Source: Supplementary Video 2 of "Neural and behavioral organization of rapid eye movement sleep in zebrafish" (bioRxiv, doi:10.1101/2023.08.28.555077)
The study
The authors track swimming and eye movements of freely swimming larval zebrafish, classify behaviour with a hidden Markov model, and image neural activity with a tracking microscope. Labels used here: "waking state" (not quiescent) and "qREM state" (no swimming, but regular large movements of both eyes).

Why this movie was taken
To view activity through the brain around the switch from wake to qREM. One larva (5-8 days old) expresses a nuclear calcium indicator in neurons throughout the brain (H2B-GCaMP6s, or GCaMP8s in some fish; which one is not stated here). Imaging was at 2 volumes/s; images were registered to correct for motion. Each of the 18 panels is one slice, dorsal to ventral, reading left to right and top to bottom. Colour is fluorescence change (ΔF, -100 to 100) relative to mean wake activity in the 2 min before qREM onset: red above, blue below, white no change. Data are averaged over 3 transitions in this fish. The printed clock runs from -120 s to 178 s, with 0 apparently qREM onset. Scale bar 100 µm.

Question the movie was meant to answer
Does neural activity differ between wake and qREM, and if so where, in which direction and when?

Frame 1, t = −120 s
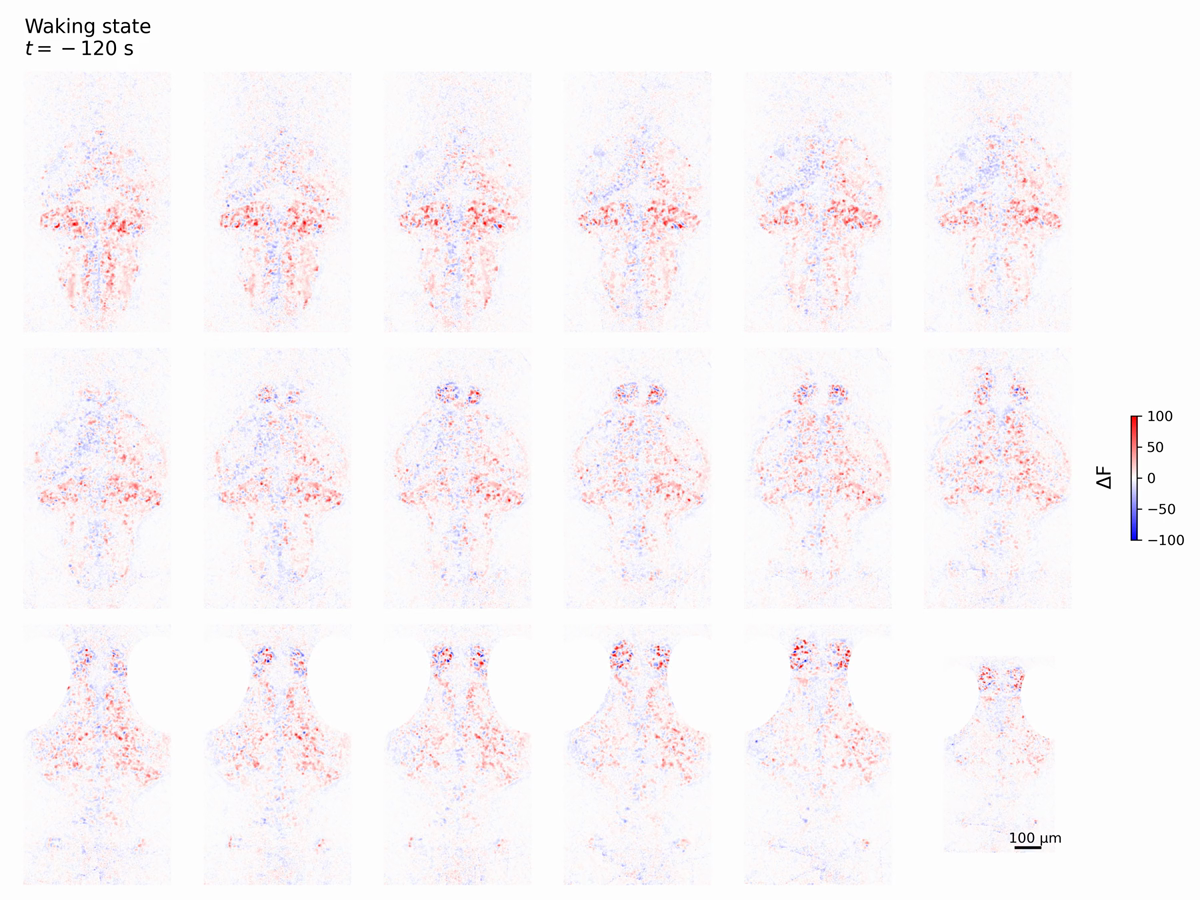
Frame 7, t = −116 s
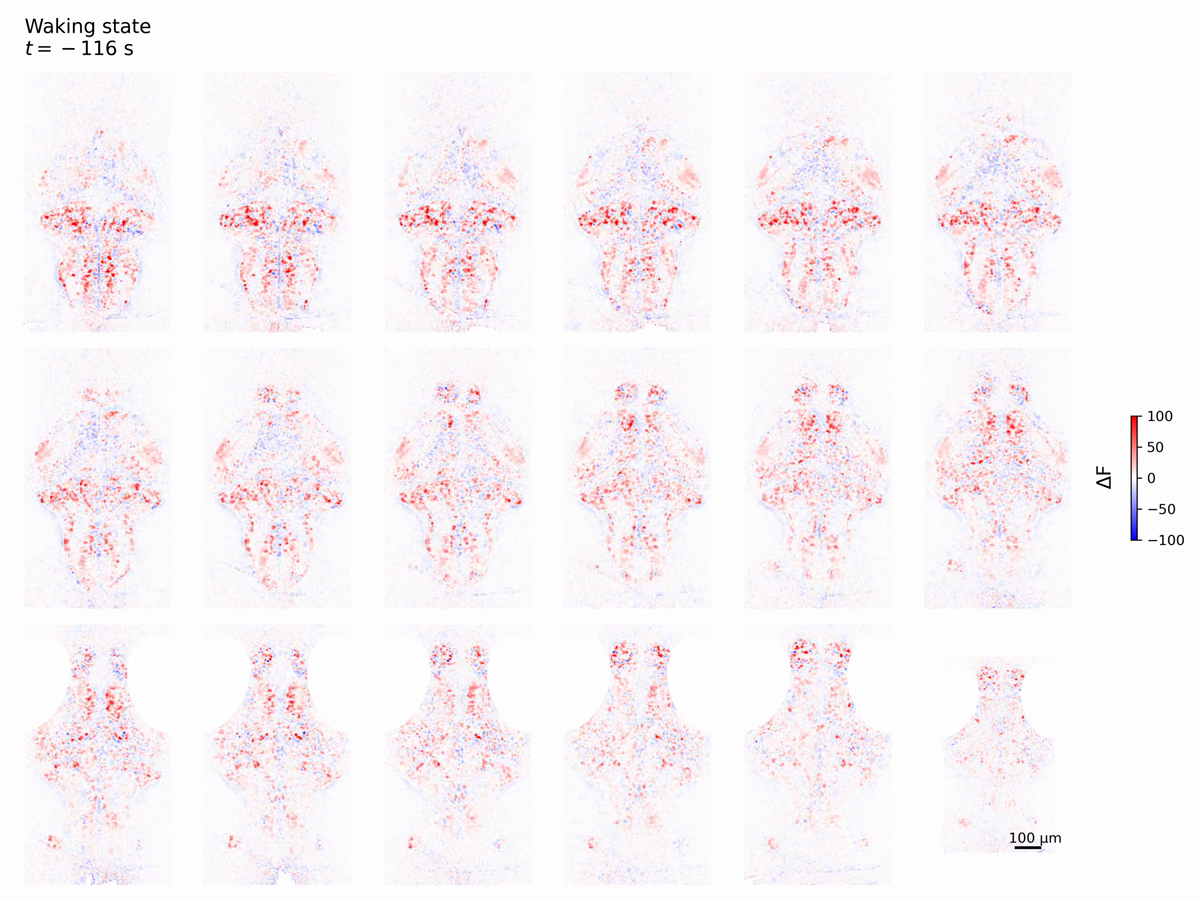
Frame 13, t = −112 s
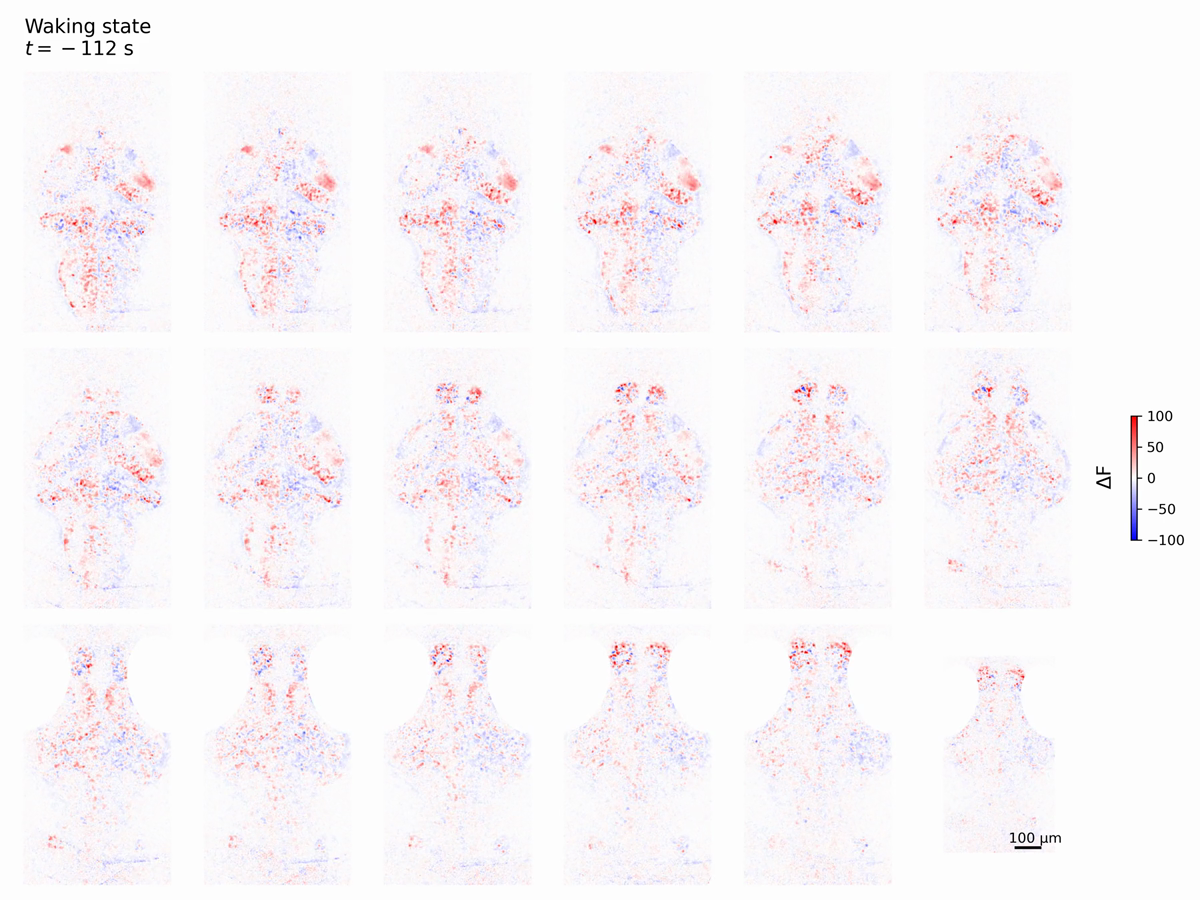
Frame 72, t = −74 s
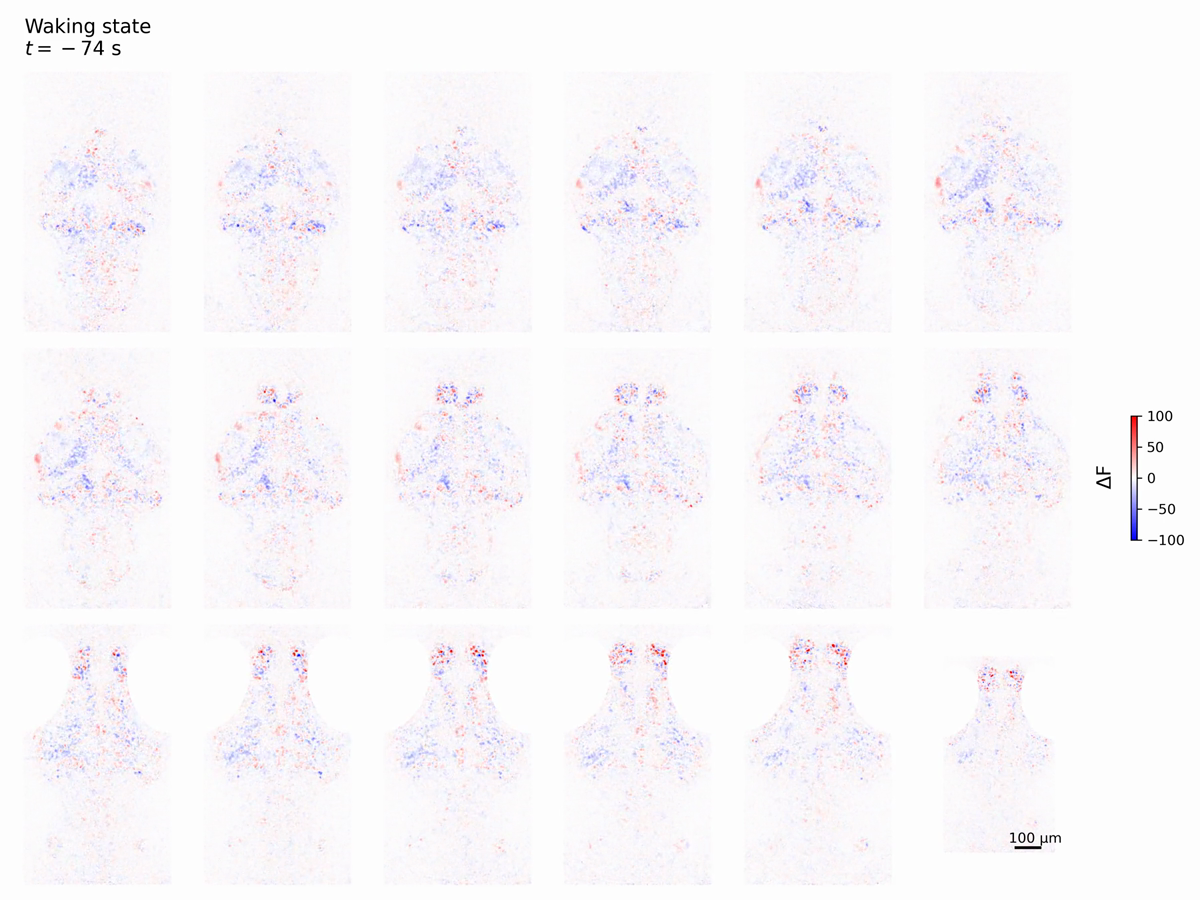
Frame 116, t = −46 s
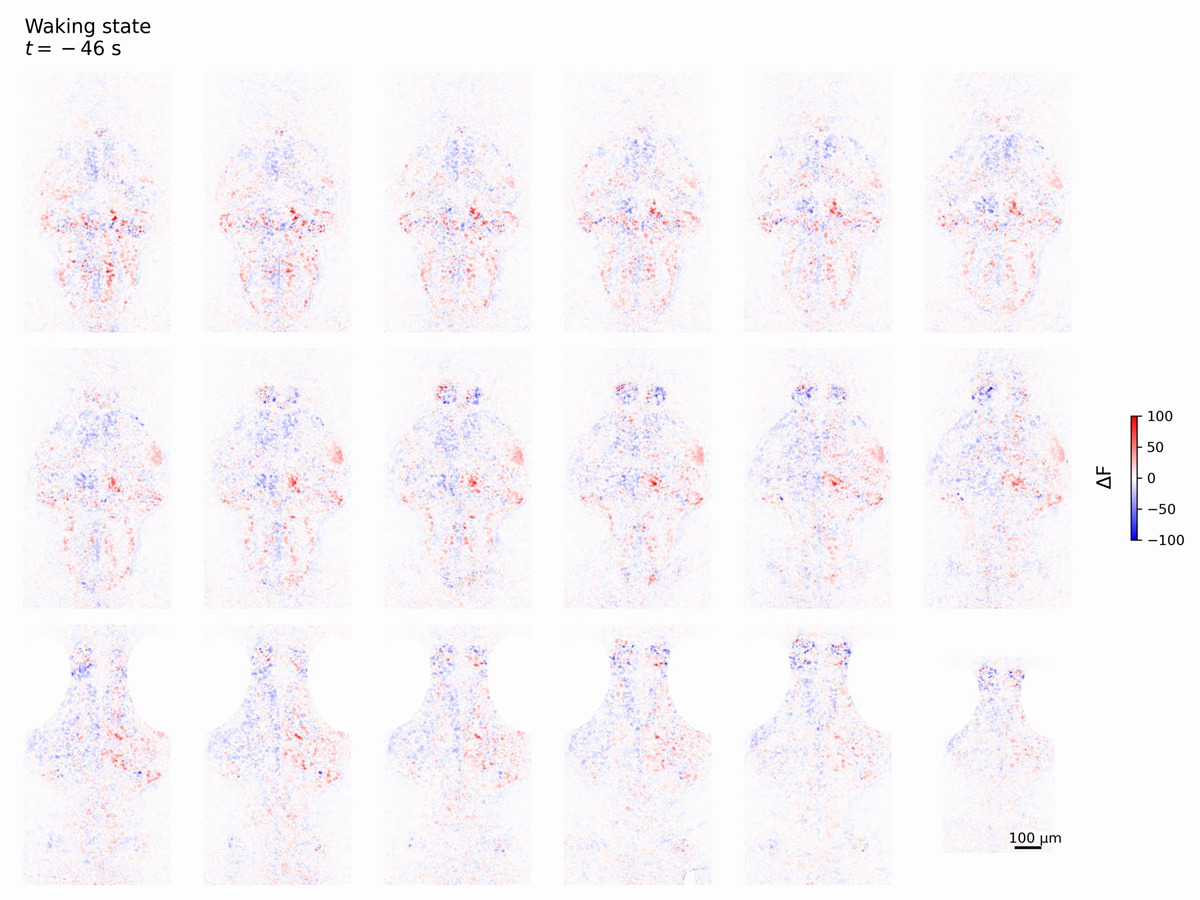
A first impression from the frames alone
Midline hindbrain neurons oppose the motor regions in wake and throughout qREM. Seen: midline cells lie below their wake mean during motor bouts (about -116, -46, -24 s), climb as the columns fall from -16 s, level off by about 8 s, stay raised to 178 s, and weaken by about a fifth when motor regions partly recover at 100 s. The same sign rule holds for seconds-long pauses and minutes-long qREM, so one population may report or help impose stillness. Known: raphe activity rises when larvae stop swimming in other work. Inference: the deep cluster could be superior raphe. Interpeduncular or oculomotor cells are not excluded, and the caudal group may be a different cell type.

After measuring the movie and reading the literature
Midline hindbrain cells rise when swimming stops
In one fish, small groups of cells along the middle of the hindbrain dim while movement-related regions are active and brighten as those regions fall silent on entry to a sleep-like state; the sleep-state rise is in the source paper, and the link between this kind of midline cell and not swimming is already known.

Three tests this claim needs cannot be run: single trials, a calcium-insensitive channel, and the fish's own swim record. The movie is one fish and an average of three transitions. A fourth test, whether the wake relation predicts the qREM rise, was run and is inconclusive.

What is seen is this. When the larva enters qREM most of the brain goes quiet, while small groups along the hindbrain midline brighten. I picked those groups from late qREM only and then looked at them in wake. After subtracting a local ring, 24 of 28 midline spots oppose the flanking motor columns in wake (6/6 deep, 11/15 and 7/7 caudal). The spots repeat across slices, so fewer cells are involved. Nineteen of 28 dip in all three motor events, and all 28 weaken at 100 s when the columns recover by a quarter. Choosing pixels from wake alone returns mostly midline, and 78% of those turn positive later.

Some measurements cut the claim back. Between the motor events the relation is absent or weak, so brief pauses are not shown to raise these cells. The level is not flat after 8 s; it peaks near 50 s and the caudal cells decline. Within qREM only the deep group keeps a significant correlation. The rule is enriched rather than unique: 15 of 60 lateral and 13 of 36 other midline spots also show it. A real inverted halo, about one sixth of the signal, produces some of the weaker midline cases.

The best reading is dorsal and inferior raphe, more active when the fish is not swimming. Identity is inferred from position against Fig 5i. Any part in imposing stillness is untested, and the midline trails the columns by about 4-8 s, which does not favour a trigger.

The source paper reports the qREM rise in both raphe nuclei and plots the same cells through wake. The nearest other paper opened, Qi et al., shows DRN activity raised in quiescence and related to speed, and quiescence on stimulating DRN serotonin cells. A juvenile study finds mixed signs, 38% inhibited and 26% excited by bouts. What may be left is narrow: wake dips in the caudal group, and a lag of seconds at qREM entry. Single-trial traces already held by the authors could settle both.

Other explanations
1. Inverted halo from background subtraction or registration. For: halo is real, even outside the brain, and follows columns in wake (r=-0.82); deep partial r falls to -0.25 given midline halo, though that midline trace may itself contain cell signal. Other midline spots drop from 29/36 to 13/36 when the ring is removed, so many of those were halo. Against: amplitude about 4 versus 24-26; 24 of 28 spots in the named groups survive ring subtraction. About 7% for the main result.
2. A qREM-specific state component on top of motor coupling. For: source regression includes speed and still finds qREM cells; caudal-dorsal exceeds its bootstrap range (26.0 vs 14-23); caudal cells decline while columns stay low. Against: deep and caudal-ventral lie within range. About 40%, can coexist.
3. Interpeduncular, oculomotor or other midline cells. For: no label. Against: position match with Fig 5i. About 20% for the bulk.
4. Eye-movement cells. Source maps them mainly to abducens, largely suppressed in waking states. About 5%.
5. Bleaching or drift. Would lower all cells, not raise the midline. Under 3%.

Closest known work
Nearest: PMC13384494 (opened; Qi et al., eLife 2026): freely swimming larvae, nuclear indicator; DRN activity raised in spontaneous quiescence and related to speed (n=5 fish); activating DRN serotonin cells causes quiescence. Same: midline raphe opposite to locomotion. Differs: not classed as qREM, and deals with DRN, not the caudal group. It cites Marques et al. 2020 as earlier (not found in the search, not opened). Left as new: only the inferior/caudal group's wake dips and the few-second lag at qREM entry, in one fish.
PMC13376501 (opened): juvenile fish, 38% of DRN neurons inhibited and 26% excited by tail bouts; average rate not different between locomotion and quiescence, which speaks against a uniform rule.
PMC7748413 (opened): serotonergic raphe needed for NPVF-driven sleep; no bout-by-bout relation.
PMC12889612 (opened): lateral medulla anticorrelated with swim vigour in passivity; not midline.

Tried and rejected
Halo as full explanation: rejected by amplitude and ring subtraction in 24 of 28 spots, though it accounts for many other midline spots. Sign flip of every red cell: rejected, lateral 15 of 60 only, and 23 of 60 are positive. One wake event carrying the result: rejected, dropping any one leaves -0.56 to -0.84; dropping all three removes it. Midline leading the motor fall: not supported. Strong claim that wake slope accounts for most of the qREM rise: withdrawn after bootstrap. Saturation: at most 0.02% of pixels in four sampled volumes. The 10% rise times in a check were discarded, as early noise fixes them at the window edge. Not possible here: single trials, calcium-insensitive channel, cell labels, swim record, manipulation.

